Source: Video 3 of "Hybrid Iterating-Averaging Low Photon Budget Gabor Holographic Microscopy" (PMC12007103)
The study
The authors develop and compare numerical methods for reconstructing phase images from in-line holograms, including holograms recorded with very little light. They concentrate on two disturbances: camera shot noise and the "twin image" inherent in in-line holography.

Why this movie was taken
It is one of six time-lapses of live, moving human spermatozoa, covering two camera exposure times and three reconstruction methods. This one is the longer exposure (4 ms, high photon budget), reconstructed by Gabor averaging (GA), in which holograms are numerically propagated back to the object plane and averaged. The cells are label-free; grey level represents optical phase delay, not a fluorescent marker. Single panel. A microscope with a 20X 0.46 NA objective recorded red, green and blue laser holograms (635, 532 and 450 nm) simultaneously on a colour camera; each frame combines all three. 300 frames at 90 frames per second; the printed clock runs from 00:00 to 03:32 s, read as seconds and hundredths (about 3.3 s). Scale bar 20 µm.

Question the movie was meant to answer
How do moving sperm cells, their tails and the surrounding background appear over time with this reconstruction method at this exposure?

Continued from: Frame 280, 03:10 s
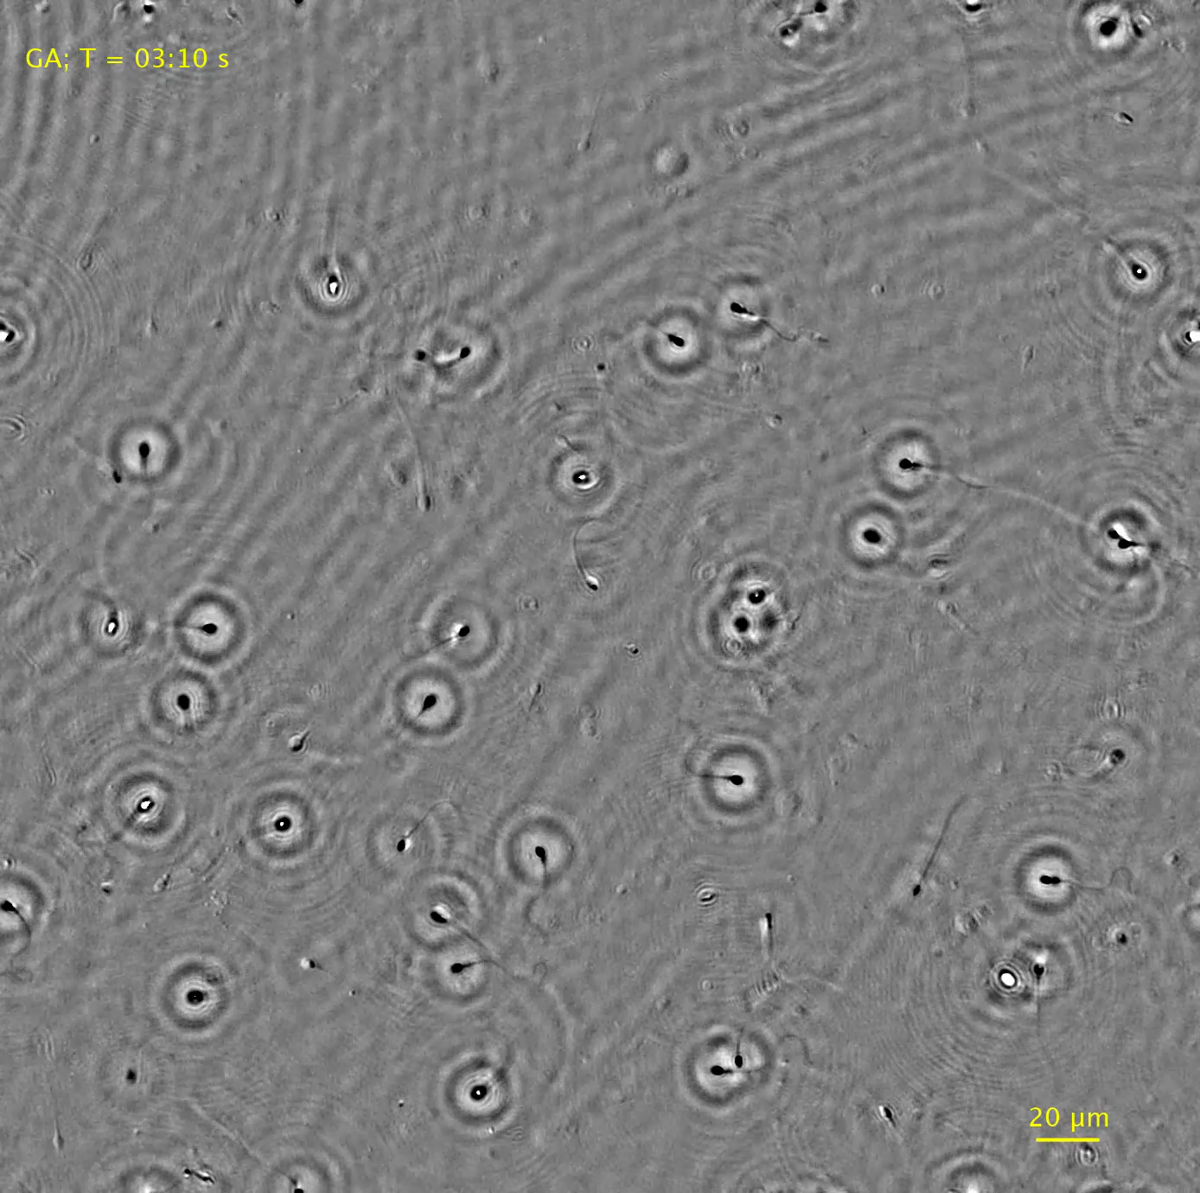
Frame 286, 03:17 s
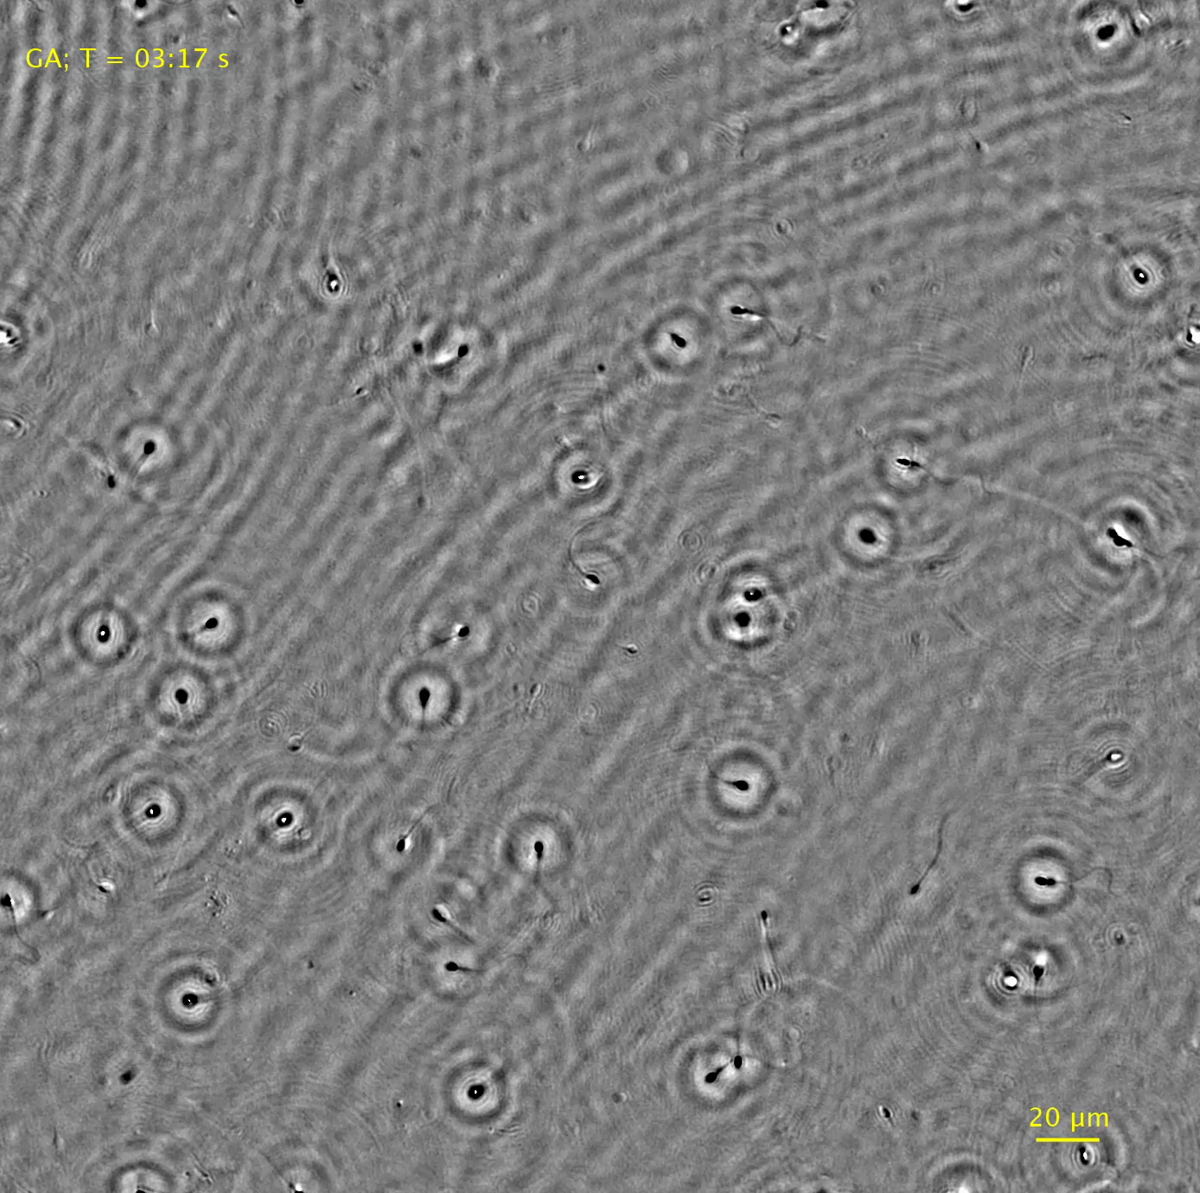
Dynein-driven beating carries the swimmers only about 1–3 µm in 0.07 s, but that is most of a fast beat. The sperm heading down just right of centre tilts its head steeply and partly flattens it again while gaining about 2 µm, which fits its 0.09 s rhythm. Right of centre, the approaching pair closes to about 8–9 µm. The crossing pair toward the lower right parts from about 7 to 10 µm as one swims off and the other barely moves, so they have not stuck.

The slow-cycling lower-right flagellum ends its pause: its straight tail bends while its head stays nearly still, probably starting the next cycle. The central tail curves more tightly near its fixed head.

The faint elongated form left of centre shows up in some strongly fringed frames and nearly vanishes when the fringes weaken, always in the same place. That fits a motionless object, perhaps an immobile sperm, that the averaged background normally cancels; whether it is a cell or debris cannot be told.

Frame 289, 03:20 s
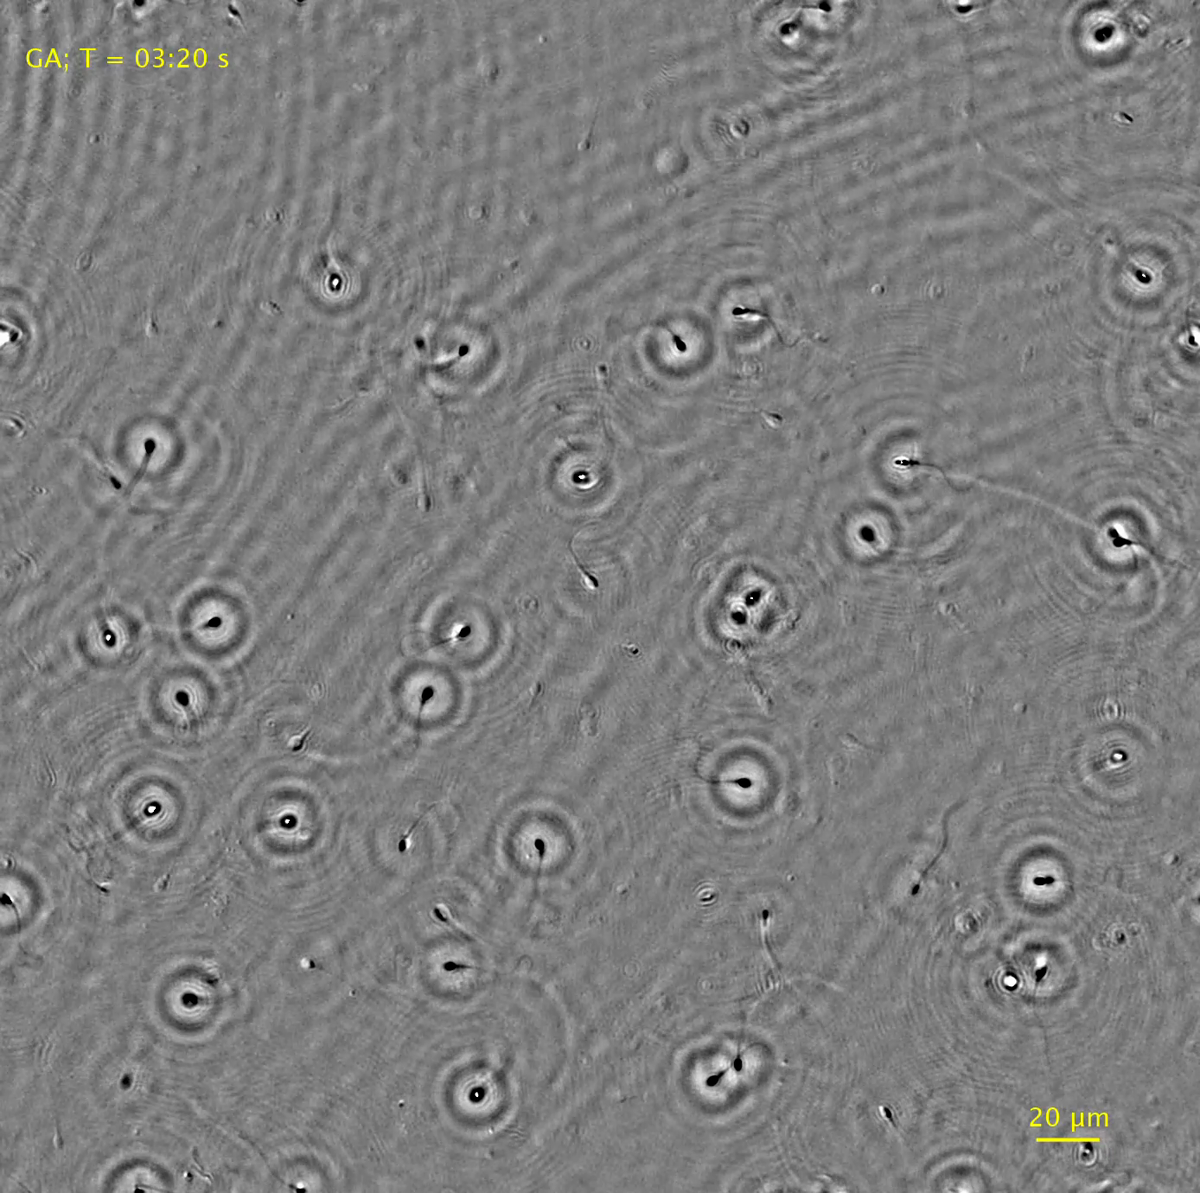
Over about 0.03 s, roughly a third of a fast beat, dynein-driven bending shows more in head and tail angles than in travel. In the sperm just below the looped tail, the head yaws from nearly upright to a clear tilt and the near part of its tail turns with it, while the head moves only about 2 µm. Most other heads shift about 0.5–2 µm, part of it side swing. The approaching pair right of centre closes from about 8.5 to 7 µm, still with no sign of sticking.

The central sperm unbends the part of its tail nearest the fixed head, leaving a distal hook, and the head turns steeper. The bend has probably moved tipward along the axoneme, as expected for an active beat on an adhered cell.

At lower right, the slow-cycling flagellum goes from a gentle curve to a shallow S around a nearly still head, supporting the start of its next cycle.

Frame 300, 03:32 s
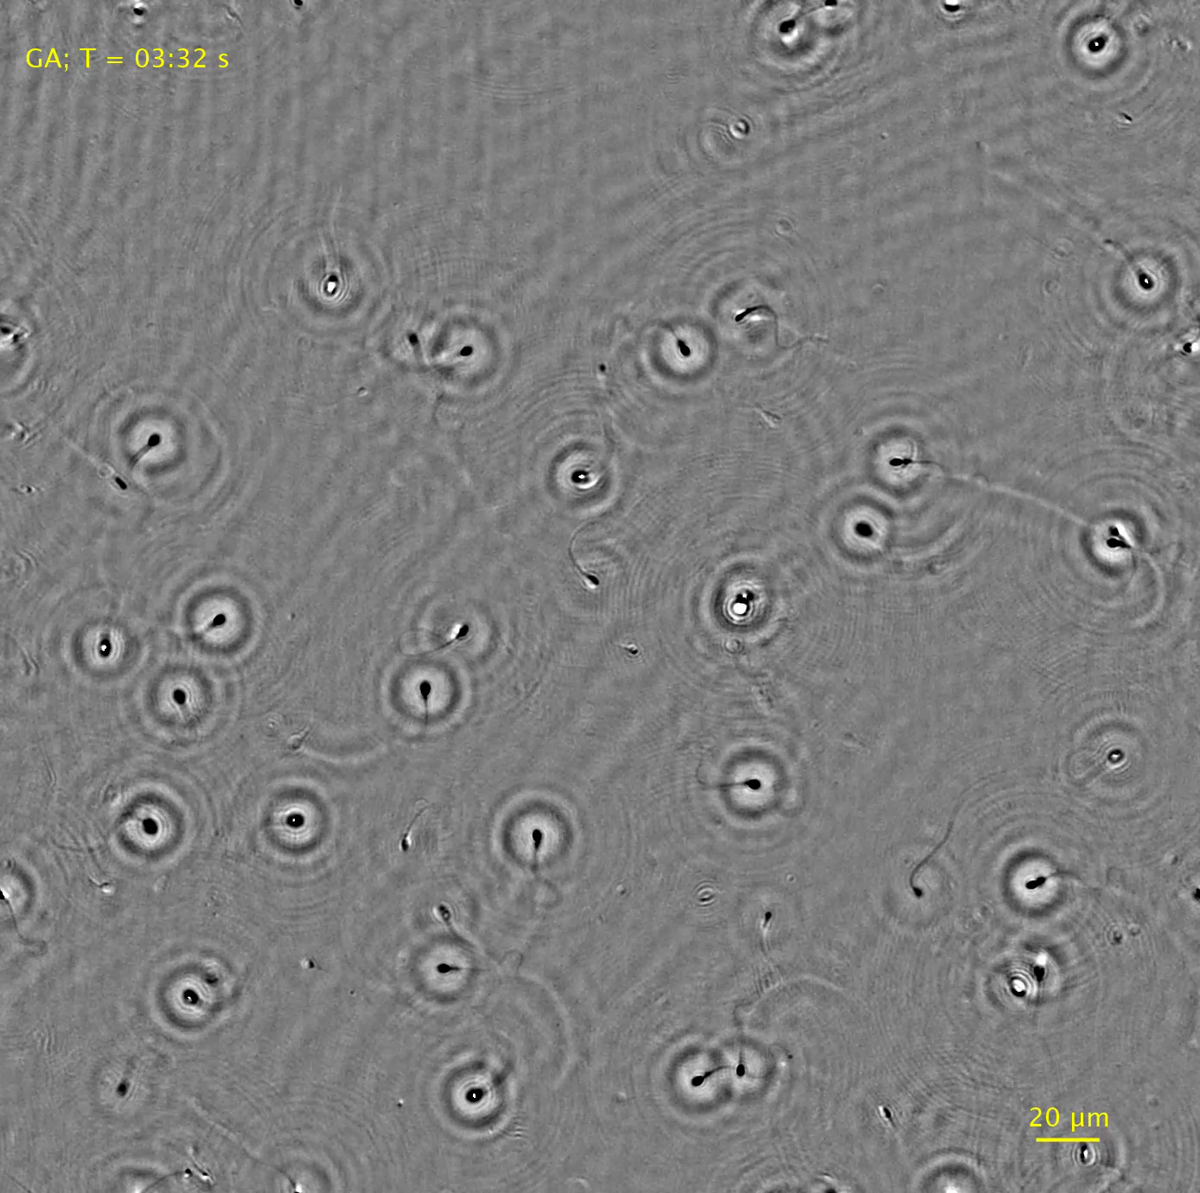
Dynein-driven beating stays rhythmic to the movie's end. The sperm heading down just right of centre swings its head flatter and steep again in about 0.1 s while gaining about 2 µm, close to its earlier tempo. The crossing pair toward the bottom parts from about 9 to 14 µm, mainly as one swims off with its tail trailing back toward its neighbour.

The approaching pair right of centre closes to about 4 µm until their optical images overlap. One head turns bright, probably from overlapping diffraction or a depth change, and the movie ends before showing whether they separate. At the far right, the slowed swimmer ends beside a stuck sperm, their heads almost touching.

The restrained lower-left head darkens, then swings about 5 µm, repeating its earlier sequence. The central sperm arches its tail again around a fixed head.

At lower right, the slow flagellum curls into a hook on the same side as one about 0.75 s before, with an opposite bend between them, so a full cycle takes most of a second here; this is nearer 1–3 cycles per second than a steady beat.

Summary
Each sperm's flagellum turns ATP-driven dynein sliding into bending waves; from other work, this pushes the head forward while sideways forces yaw it. Swimmers moved head-first along their paths at about 11–32 µm/s, with head swings mostly about 7–11 per second (5 in the slowest), probably individual beats. Most paths curved steadily, turning 70–280° over the movie with radii of about 15–55 µm, some clockwise and some counterclockwise; one cell swam about 77 µm yet ended 13 µm from its start. Others beat without progress: the central sperm's tail cycled about 7 times per second around a fixed head, as did a folded tail at right. At lower left, a head swung 5–6 µm and returned while its tail swept freely. At lower right, one flagellum bent slowly, paused and opened, yet its cell advanced about 29 µm. Several swimmers crossed and separated. A pair right of centre overlapped when the movie ended, and a swimmer at the far right slowed and stopped beside a stuck cell.

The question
The movie answers this partly. Dense heads remain clear and trackable throughout, although rings surround many and their centres switch between dark and bright. Tails appear as thin dark curves on many cells, well enough to follow bending, but distal parts often fade. Long pale arcs are not tails: they lie along head paths, even before the cell arrives, so the recording's average was evidently subtracted. The same subtraction would hide motionless cells and give stuck heads half-dark, half-bright images. The background is mostly even, shows broad fringes in scattered frames (2.16, 2.68 s), and is strongly striped in several frames between 3.07 and 3.17 s, hiding faint tails; these fringes also reveal a fixed, sperm-like form that may be an immobile cell. The other two 4 ms reconstructions of the same cells show the same fringes and the same form but much weaker rings, so the rings belong largely to GA; low light was not compared.

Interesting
1. Neighbouring swimmers circle in opposite senses. A one-sided beat without full rolling fits; in mouse sperm, the face the head presents sets the turning direction [PMC4354980]. Confidence is high for the curved paths, low to moderate for this cause. Three-dimensional tracking of head face and flagellum could test it.

2. The lower-right flagellum bends, pauses and opens irregularly, at perhaps 1–3 cycles per second, and its head advances mainly when bends open. Low ATP or altered dynein regulation could explain it; its tail tip moves along too, so a tether is unlikely. I am fairly confident of the slow strokes, but not the cause. ATP measurement and reactivation of demembranated cells would help.

3. The looped tail left of centre opens and narrows smoothly about once per second. Slow rolling of a coiled cell or active bending could explain it; confidence in either is low to moderate. Its ring changes do not decide, because they peak at both extremes. Three-dimensional tracking before and after inhibiting dynein, plus a viability stain, could separate them.

